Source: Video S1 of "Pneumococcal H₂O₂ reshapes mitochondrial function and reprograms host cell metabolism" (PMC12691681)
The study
The authors infect human lung epithelial cells with pneumococcus, which makes hydrogen peroxide, and test what happens to the cells' mitochondria, metabolism and survival.

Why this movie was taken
It is part of the tests for apoptosis. Live confocal imaging of cultured human lung cells; the caption says Calu-3 (bronchial), but the methods describe A549 (alveolar), so the line is unsure. Left column: staurosporine, a known apoptosis inducer (1 or 10 µM; probably 10), labelled 7 h. Right column: infection with wild-type strain TIGR4, labelled 5-10 h post infection. Top row: DNA (DAPI, blue), wheat germ agglutinin (WGA, red, binds cell-surface sugars) and CellEvent caspase-3/7 reagent (green, fluoresces when these caspases are active). Bottom row: same fields without blue. Each column has its own clock: left 0 to 421 min; right about 5 h 06 min in the first frame and 7 h 05 min in the last usable frame, so the columns are not synchronised. Scale bar 5 µm.

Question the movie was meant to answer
Does caspase-3/7 signal appear in the treated or infected cells, and if so when and where?

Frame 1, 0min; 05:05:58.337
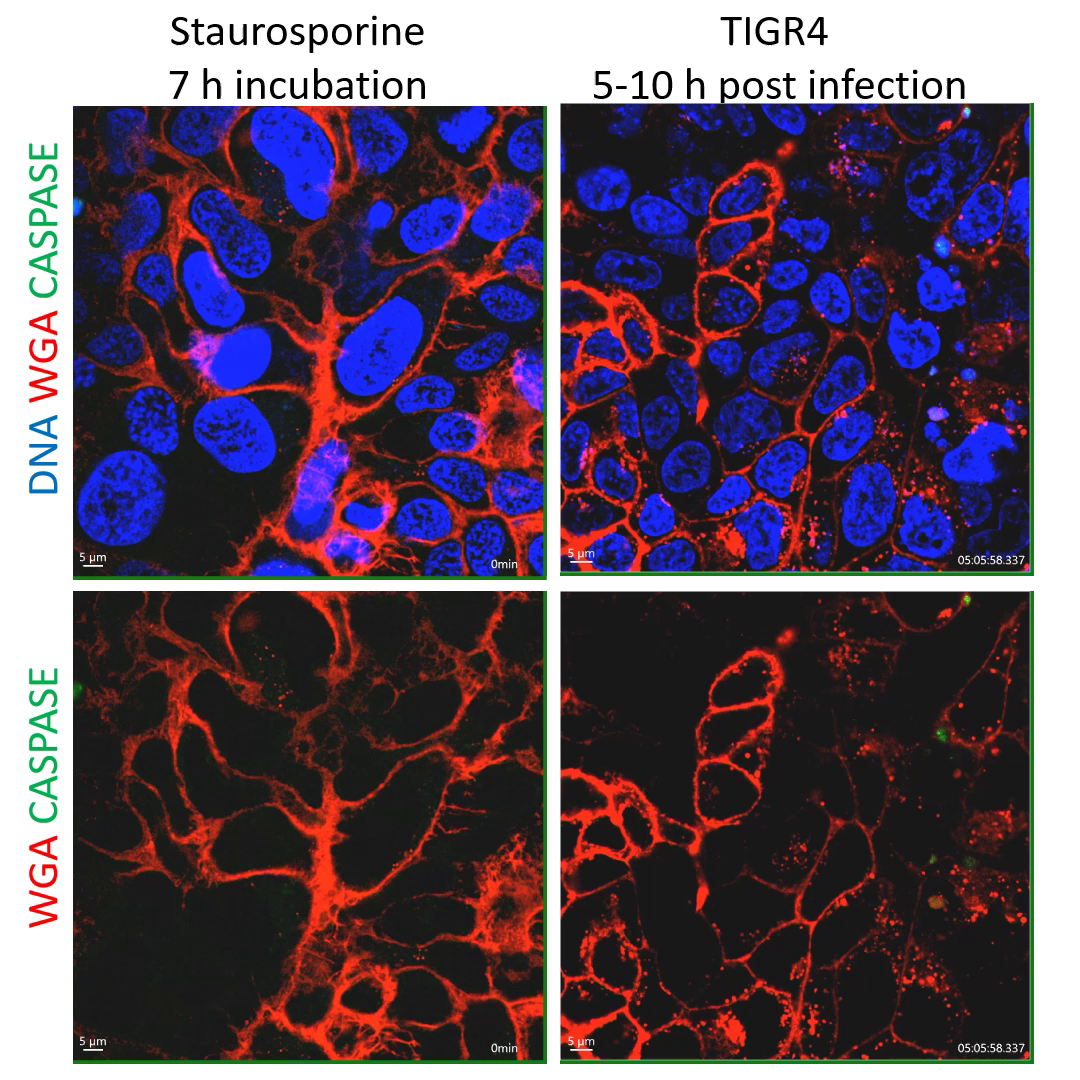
Human lung epithelial cells sit here as a packed sheet, and the experiment asks whether they die by executing apoptosis. WGA binds sialic acid and N-acetylglucosamine on surface glycoproteins, so it outlines the cells, while DAPI marks nuclei. The caspase reagent becomes fluorescent when caspase-3/7 cut its DEVD peptide, freeing a dye that binds DNA, so a true positive should light up a nucleus. Staurosporine, a broad kinase inhibitor, is known to trigger mitochondrial cytochrome c release and then these caspases. TIGR4 instead exposes cells to hydrogen peroxide and the pore-forming toxin pneumolysin, which could kill with or without caspases.

At clock zero, the staurosporine-treated cells have not activated executioner caspases: their nuclei are mostly smooth and oval, with only faint specks of caspase signal. Thin WGA-positive processes span some gaps between cells, possibly retraction fibres or normal contacts.

The infected cells are already five hours in. Most keep intact nuclei without caspase signal, but WGA outlines are uneven and many puncta are present, perhaps endocytic vesicles or bacteria; pneumococcal neuraminidase could also thin the sugar coat. The few caspase-positive spots lie near small DNA-containing bodies, probably remnants of cells that died earlier.

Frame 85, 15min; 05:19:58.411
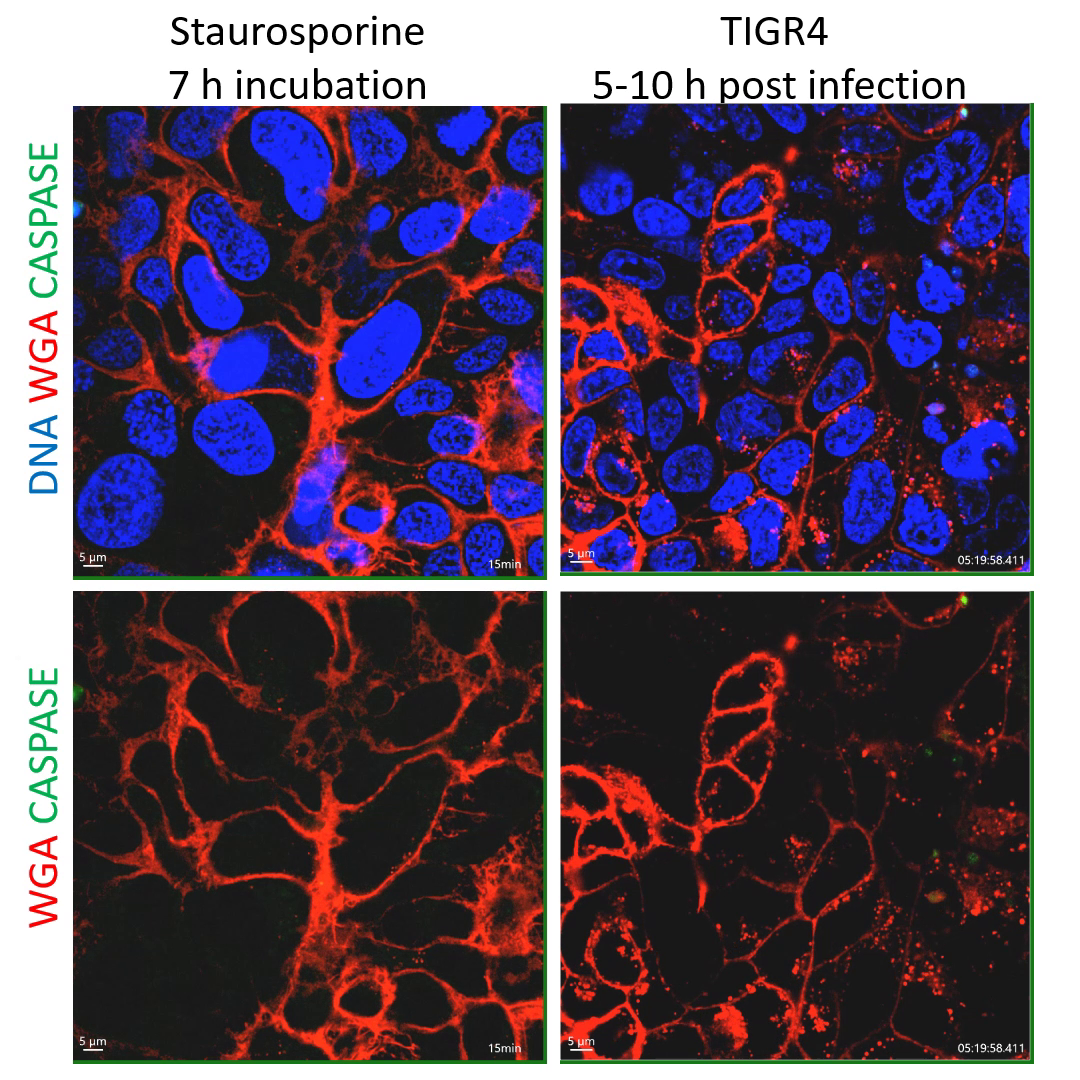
Neither population starts executing apoptosis in these 14-15 minutes. The staurosporine-treated cells keep full, uncondensed nuclei and WGA-labelled borders, and no nucleus gains caspase signal. That fits the known lag of staurosporine, since mitochondria must release cytochrome c before caspase-9 can activate caspase-3/7. A faint DNA-stained area emerges beside one central nucleus, probably a neighbouring nucleus entering the optical plane rather than DNA leaking out.

The infected cells change more. WGA-positive puncta gather into a coarser cluster inside some cells, such as the lowest one in the strongly outlined chain, although their number across the sheet does not rise, while some borders on the more damaged side fade. These cells are probably internalising labelled membrane, either by ordinary endocytosis of bound WGA or while removing pneumolysin pores; focus drift could contribute to the fading. Infected nuclei take up more DNA stain, so dye is still loading and brightness alone does not show condensation. They shift slightly but stay intact. The few caspase-positive spots remain tiny and do not spread into nearby nuclei, which supports the earlier reading that they are remnants.

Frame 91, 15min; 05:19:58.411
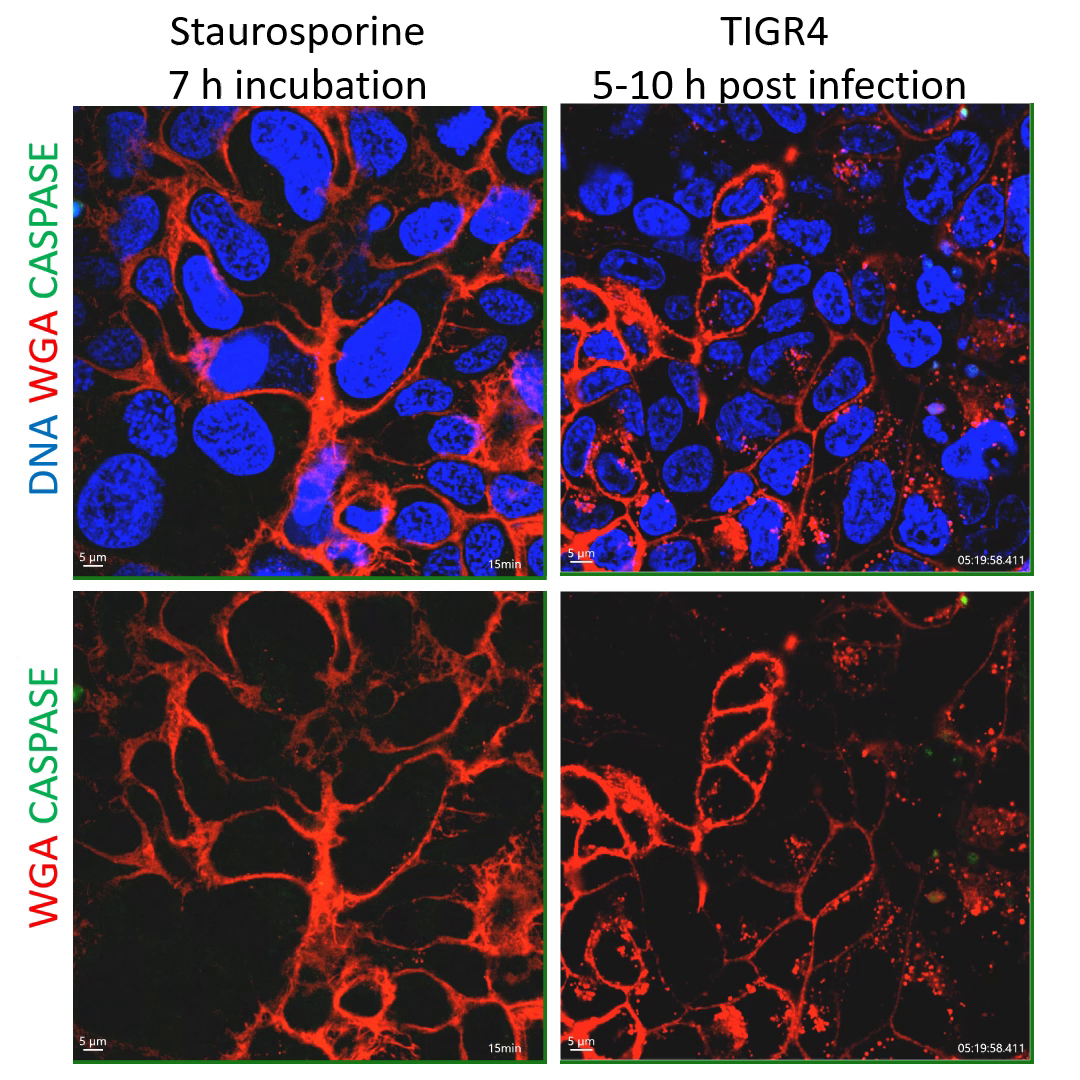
Neither population advances here: both clocks stand still, so this is the same biological moment, and the lack of new caspase-3/7 signal says nothing further about how long the cells resist apoptosis.

One earlier statement needs narrowing. Not every staurosporine-treated nucleus is uncondensed: one cell near the upper edge holds a dense, ragged-edged DNA mass without caspase signal. It could be in mitosis, since mitotic chromosomes lose the smooth nuclear outline, or it could be a nucleus beginning to condense. Later frames could separate the two, because a dividing cell should split its DNA while an apoptotic one should fragment it and gain caspase signal.

Among the infected cells, several nuclei on the more damaged side are lobed and densely stained, yet they lack caspase signal. Their shape may reflect injury without executioner caspase activity, but overlapping nuclei or normal variation could look similar.

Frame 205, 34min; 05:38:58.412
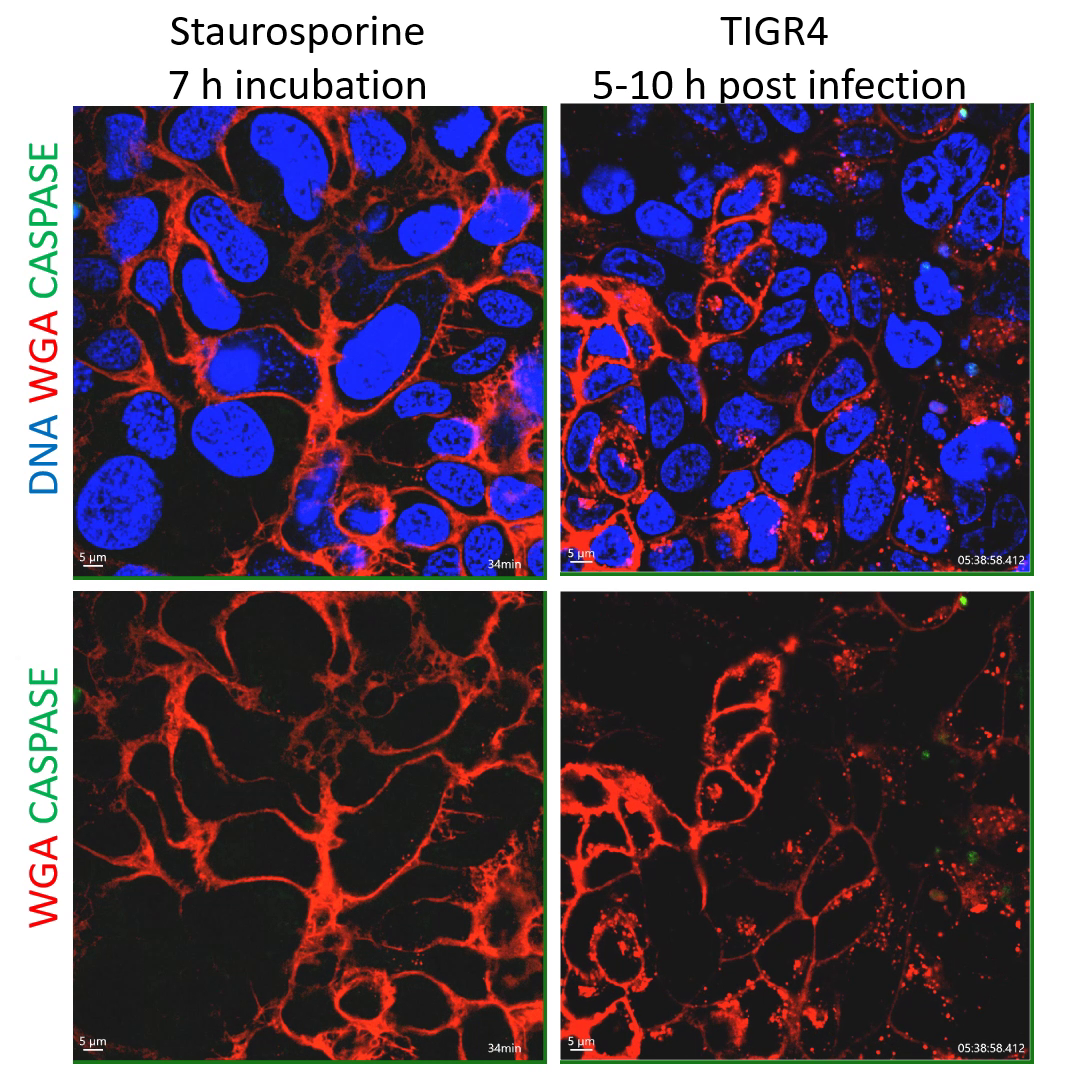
Nineteen minutes on, neither population has switched on executioner caspases in its intact nuclei, but the sheets are not idle. In the staurosporine-treated cell left of centre, the faint DNA stain beside the nucleus resolves into fine specks across the cytoplasm while the nucleus stays smooth and compact. That weakens my earlier reading of a neighbouring nucleus entering the plane. The specks could be mitochondrial DNA, dye in vesicles or cytosolic DNA; without caspase signal they do not establish apoptosis. The ragged DNA mass near the upper edge has neither divided nor fragmented, so mitotic delay and early condensation both remain possible.

Some infected cells keep gathering coarse internal WGA patches, most clearly a rounded one in the lowest cell of the strongly outlined chain, while some neighbouring borders fade. The number of puncta across the sheet stays level, so labelled membrane is collecting inside individual cells rather than being taken up ever faster everywhere. That fits internalisation, perhaps as repair of pneumolysin damage. Caspase signal remains confined to a few small spots, mostly near compact DNA bodies, and does not spread to intact nuclei.

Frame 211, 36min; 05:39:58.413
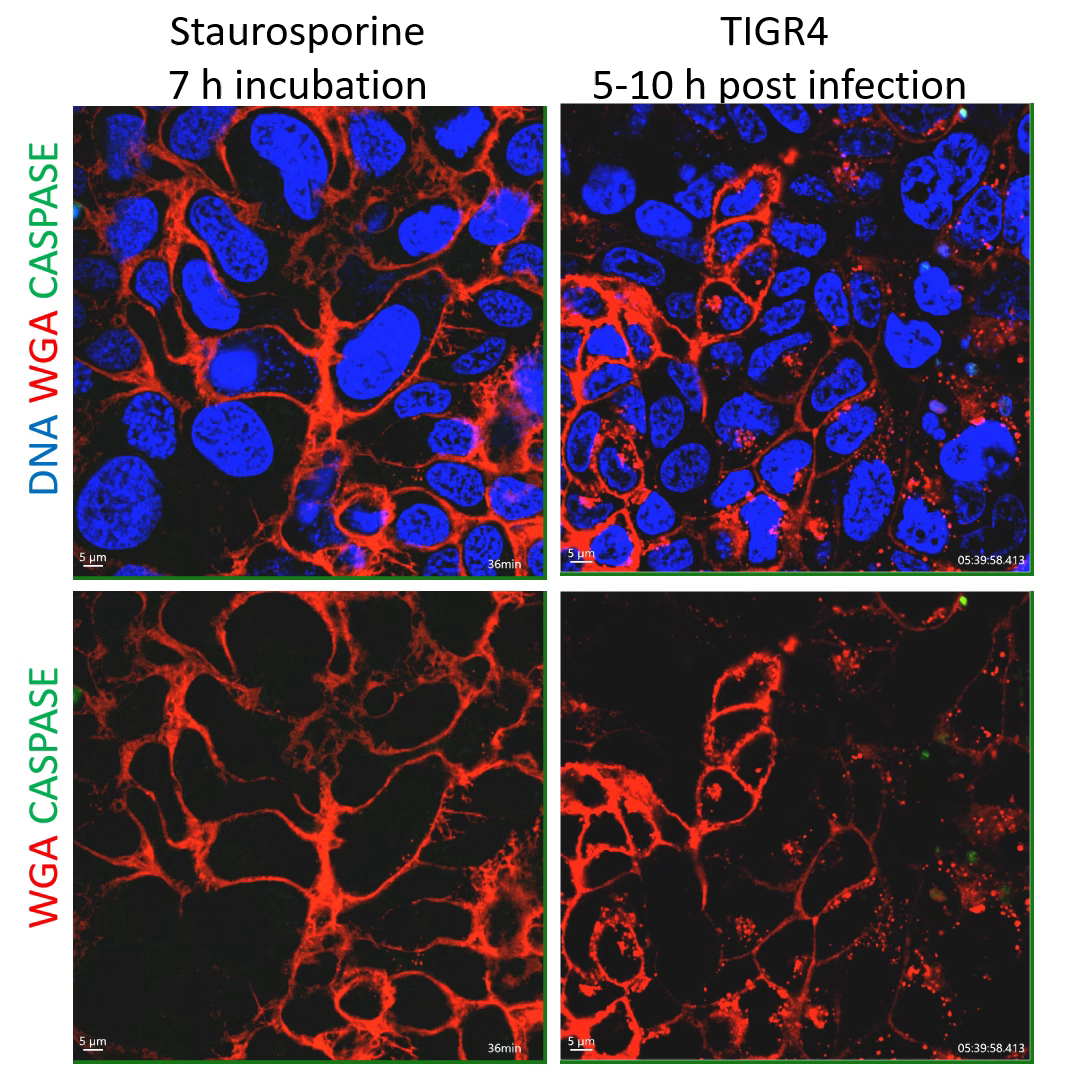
Neither population takes a visible step toward apoptosis in this short interval, two minutes under staurosporine and one minute in infection. Intact nuclei keep their size and chromatin texture and gain no caspase-3/7 signal. Such a brief pause is uninformative about resistance, because cells can wait hours before executioner caspases switch on, then activate them within minutes.

The staurosporine-treated cell left of centre still holds fine DNA-stained specks beside its smooth nucleus. Similar, fainter specks lie in the cytoplasm of the large-nucleus cell to its right and in a cell below, so this is not one cell's peculiarity. Mitochondrial nucleoids or dye-loaded vesicles are therefore more likely than DNA leaking from a single damaged nucleus, though no mitochondrial marker confirms this. The ragged DNA mass near the upper edge neither divides nor fragments.

In the infected sheet, internal WGA puncta shift only slightly, and the caspase-positive spots stay small and in place, consistent with old remnants.

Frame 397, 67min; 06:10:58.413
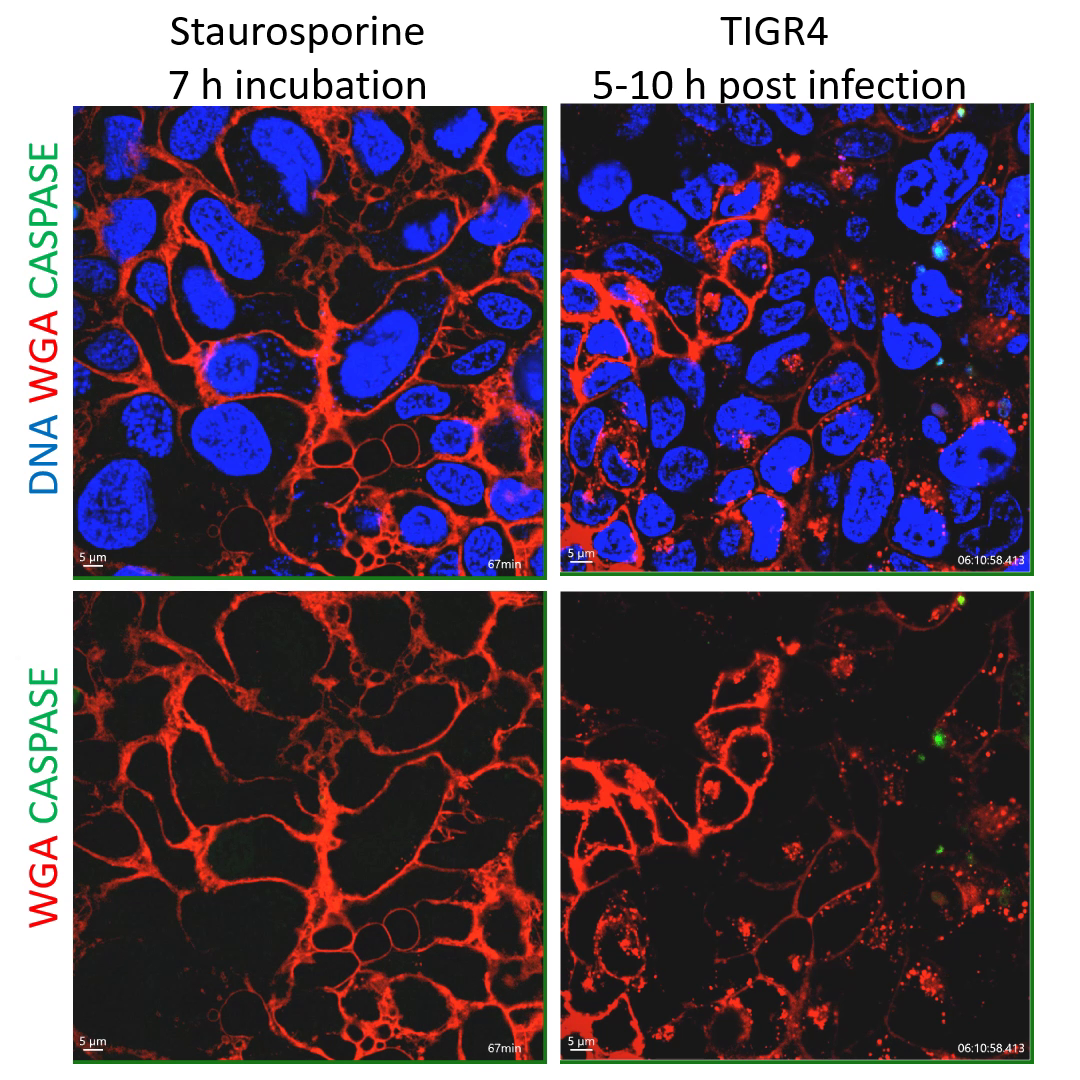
Under staurosporine, some cells now bleb. From about 45-48 minutes, thin WGA-lined, DNA-free bubbles swell among the lower cells; one on the right is about 9 µm across, a larger one bulges beside the lower cells, and a cluster of smaller ones lies below. Membrane has probably detached from the actin cortex and ballooned under cytoplasmic pressure. Apoptotic blebbing usually follows caspase cleavage of ROCK1, but these blebs carry no caspase-3/7 signal, so kinase inhibition may have weakened the cortex directly; vacuoles are another possibility. One elongated nucleus among these cells fades as the first bubbles appear, probably because it leaves the plane. The cell left of centre shows clearer cytoplasmic DNA specks and perhaps a very faint caspase haze, too weak to count as activation.

In the infected sheet, a caspase-positive spot brightens on a small, compact DNA body at the damaged side. This weakens my view that all such spots are old remnants: it may be fresh activation in a dying cell, or debris drifting into focus. Surrounding large nuclei stay negative, while the upper outlined cells' borders turn ragged.

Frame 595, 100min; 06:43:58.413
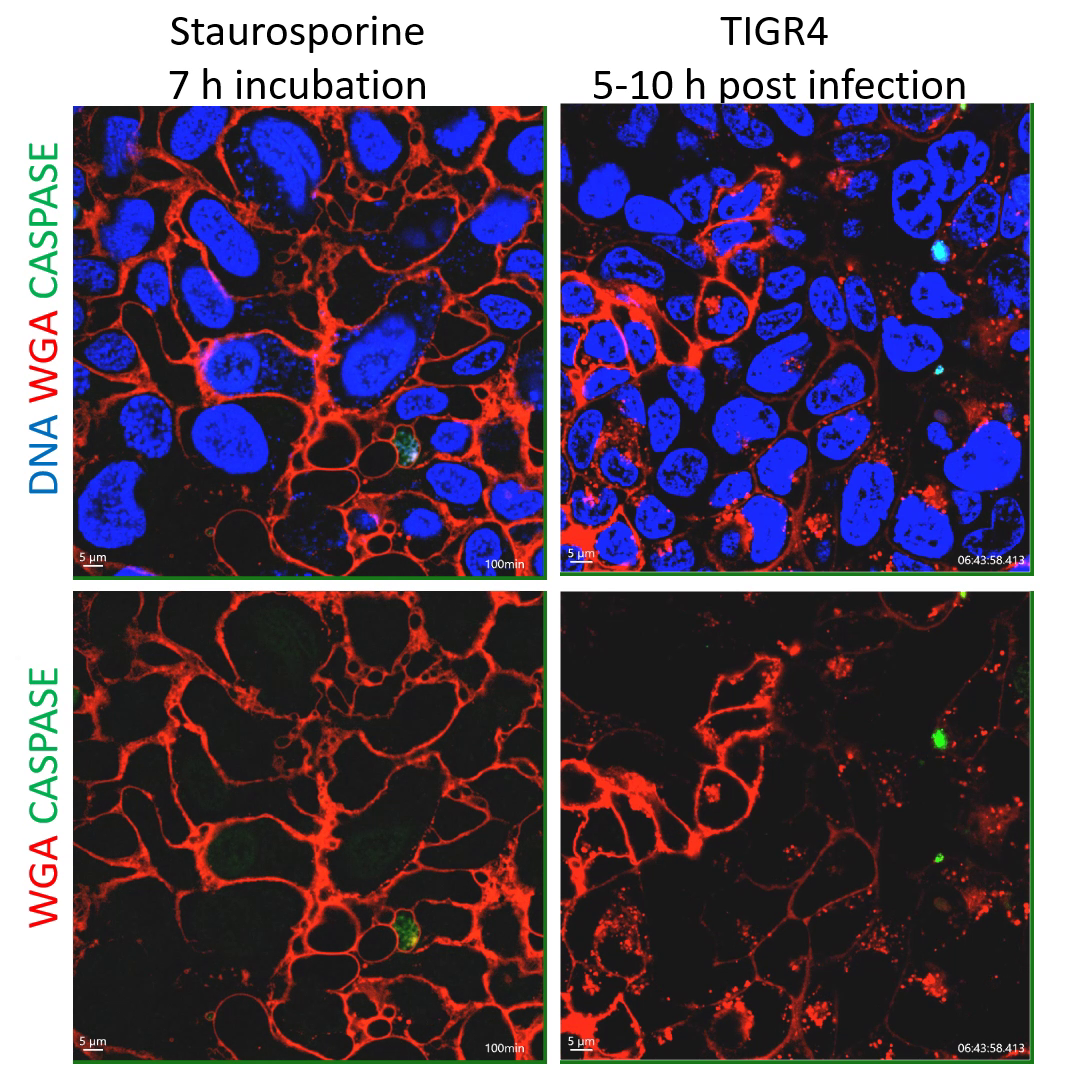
A staurosporine-induced bleb now fills with executioner caspase signal. At about 97-98 minutes the rightmost bleb among the lower cells, empty until then, floods with caspase-3/7 signal and DNA-stained granules within about a minute, still inside its own WGA-lined outline. So this is the bleb itself changing, not a nucleus drifting into the plane. WGA, a lectin that cannot cross an intact membrane, then begins to stain its interior. The bleb's membrane has probably become leaky, letting stains reach its contents and already active caspase cut the reporter; a sudden burst of activity inside the bleb is the alternative.

Blebs had been swelling here for about 50 minutes, so membrane detachment precedes detectable caspase signal. A faint caspase haze strengthens over the nucleus left of centre and a cleft nucleus near the top, perhaps early activation. Cytoplasmic DNA specks persist, and one upper nucleus gradually dims, probably leaving focus.

In the infected sheet, the compact DNA body and a smaller spot below it stay put while their caspase signal intensifies, making drifting debris less likely. Adjacent large nuclei remain intact and negative, so activation is isolated.

